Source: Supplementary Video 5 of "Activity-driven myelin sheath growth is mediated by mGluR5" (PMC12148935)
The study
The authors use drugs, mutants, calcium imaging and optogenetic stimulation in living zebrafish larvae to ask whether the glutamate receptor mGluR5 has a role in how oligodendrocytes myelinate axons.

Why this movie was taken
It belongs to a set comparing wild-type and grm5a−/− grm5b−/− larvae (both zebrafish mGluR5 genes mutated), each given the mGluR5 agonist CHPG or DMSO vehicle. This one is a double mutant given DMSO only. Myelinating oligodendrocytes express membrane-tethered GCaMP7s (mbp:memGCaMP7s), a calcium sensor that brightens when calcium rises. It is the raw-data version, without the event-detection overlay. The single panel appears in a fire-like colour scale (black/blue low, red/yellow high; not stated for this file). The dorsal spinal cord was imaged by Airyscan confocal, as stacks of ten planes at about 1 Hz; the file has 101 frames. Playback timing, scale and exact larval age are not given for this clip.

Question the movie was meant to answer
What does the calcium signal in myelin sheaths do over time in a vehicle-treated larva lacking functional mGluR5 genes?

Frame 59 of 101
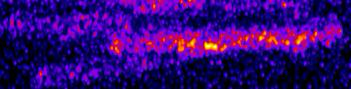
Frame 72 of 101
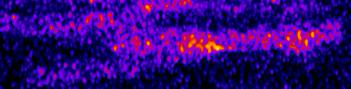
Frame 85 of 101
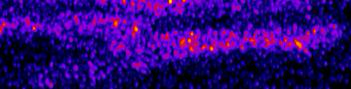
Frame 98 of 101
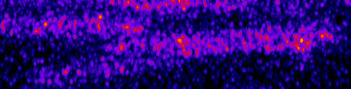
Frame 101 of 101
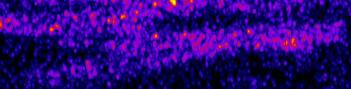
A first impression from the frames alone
A delayed, ramp-like second rise begins as the main sheath peaks. The frames show the band starting to brighten within a few seconds of the main sheath's step, climbing for roughly thirty seconds without a step, and staying raised at the end while the main sheath returns to rest. The opposite trends argue against a shared focus or illumination change. The authors' event overlay reportedly does not mark this band, so slow events of this shape may be missed by detection. Inference: the second rise could be a delayed response of the same oligodendrocyte, a signal passed to an adjacent sheath, a shared axonal drive handled differently, or coincidence.

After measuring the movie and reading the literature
A neighbouring myelin sheath slowly brightens, and goes unflagged
In one recording of a zebrafish larva lacking the glutamate receptor mGluR5, a second myelin sheath beside the one the authors highlight about doubles its calcium-sensor signal over roughly half a minute, starting as the first sheath nears its peak, yet the authors' event overlay does not mark it.

What cannot be tested here comes first: whether the two sheaths share a cell or axon, whether their lag beats chance, and whether the second sheath moved in z. What is seen is one sheath, in one recording, that brightens while its neighbour is active.

The movie shows myelin sheaths in the dorsal spinal cord of a larva lacking functional mGluR5 genes. The authors use it to display one calcium event in one sheath. The first reader noticed a second structure brightening beside it, and that is correct. It ends sharply at x about 148, overlaps the main sheath's left end side by side, and in Fig. 4b' continues left to its own far end. Its signal is flat for 45 frames, starts up at about frame 50, climbs for about 30 frames and roughly doubles (dF/F about 1.1; 11.5 baseline SDs). The grey AQuA2 rendering gives the same onset and size. On average a ramp fits better than a step, but in short segments two steps fit as well or slightly better.

Simple artefacts fail. The other structures change by 18% or less, background is flat, the band does not move or sharpen, and it rises along its whole visible length. Axial drift at the edge of the ten-plane stack stays possible.

The timing claim needs correction. The main sheath's right end rises from about frame 22-30, the left end is half-way at about frame 51, and the peak is at frames 56-61. The band begins during that left-end rise, and the left end is still raised at the end. This is one pair and one lag. Onset does not travel away from the contact; the lower sheath also lies against the main one and barely changes; imaging was in MS222, a Na+ channel blocker; and 0 of 3 other raw movies shows a similar neighbour ramp, though one has staggered activity of a different shape. Coincidence is the most economical reading.

The overlay leaves the band unmarked in every frame sampled, and Fig. 4b' leaves it grey, although its amplitude is close to the paper's typical mutant-DMSO event. Neither slowness nor weakness explains this well: slow rises in Videos 6 and 8 are marked, and the band's pixel z exceeds the marked sheath's. Yet Video 8's late S2 rise is only partly marked. The cause is undecided.

In the passages read, the paper does not mention it. Calcium transients in individual sheaths are known. The key 2018 and 2019 papers were not readable here. What is left is one example of a sizeable rise missing from an automated event map.

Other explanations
1. Same oligodendrocyte, delayed response (about 18%). For: overlapping ends, close onset. Against: no cell body or process visible; kinetics differ. Untested.
2. Signal passed from the main sheath, or shared axonal drive (about 8%). For: onset falls within the rise of the main sheath's nearest end. Against: no spread away from the contact (best single-step frames 59-68, not ordered by distance); the lower sheath, also touching in projection, does not follow; MS222 background; side-by-side overlap suggests different axons (inference). Untested.
3. Axial drift of a sheath at the stack edge (about 8%). For: the registration named in Methods is an image-plane tool (TurboReg; in-plane is my knowledge), and z is not recoverable here. Against: other structures nearly steady, width constant, large-drift recordings excluded by the authors.
4. Light spill from the main sheath (under 1%). Opposite trends after frame 60; the band extends about 100 px beyond it.
5. Display rescaling or illumination (under 1%). Background and reference structures flat.
6. Why detection missed it: slowness (undecided, weakened). Against: the overlay marks other slow rises (main sheath from about frame 22 to 60; a roughly 40-frame rise in Video 8). Signal weakness is also unlikely: smoothed pixel z is 8.3 for the band and 4.9 for the marked main sheath. For: the S2 rise in Video 8 is marked only at one end, so overlay coverage is incomplete elsewhere. An unfinished event, parameters or post-filtering would also do. I did not rerun AQuA2.

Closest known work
Nearest opened paper: PMC12148935 (source). Same: this recording, sheath-wide transients, a slow mutant-DMSO trace. Differs: reports only the main sheath's event. Left as new: one unmarked neighbour rise, n = 1.
- PMC10767123 (opened, passages): summarises that local calcium transients occur in individual zebrafish sheaths and predict growth or retraction (citing Baraban 2018, Krasnow 2018), and occur in mouse sheaths (Battefeld 2019). Same: individual sheaths have their own calcium activity. Differs: no neighbour lag in the passages read.
- PMC6771819 (not opened; abstract): glutamate or fibre stimulation raises calcium in pre-myelinating mouse oligodendrocytes; not neighbouring sheaths.
- PMC8032960 (not opened; abstract): baseline choice strongly changes calcium event detection, in neurons and astrocytes.
- Baraban 2018, Krasnow 2018 and Battefeld 2019 were not obtained: title searches did not return them, and two PMC ids tried from memory were unavailable. They are leads and may already show slow or staggered sheath transients.

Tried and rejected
- In-plane drift: mostly sub-pixel, band centre stable.
- Illumination or rescaling: background and top flat, lower +12 to +18%.
- LUT-inversion artefact: same onset and size in the grey AQuA2 movie.
- Spread along the band from the contact: segment timing not ordered that way.
- 'Detection misses slow events' and 'too weak to detect': both weakened.
- Edge exclusion because the band leaves the clip: Fig. 4b' shows both its ends inside the full field.
- Not done: time-shuffled lag test (one pair), AQuA2 rerun, z check, sparse labelling.

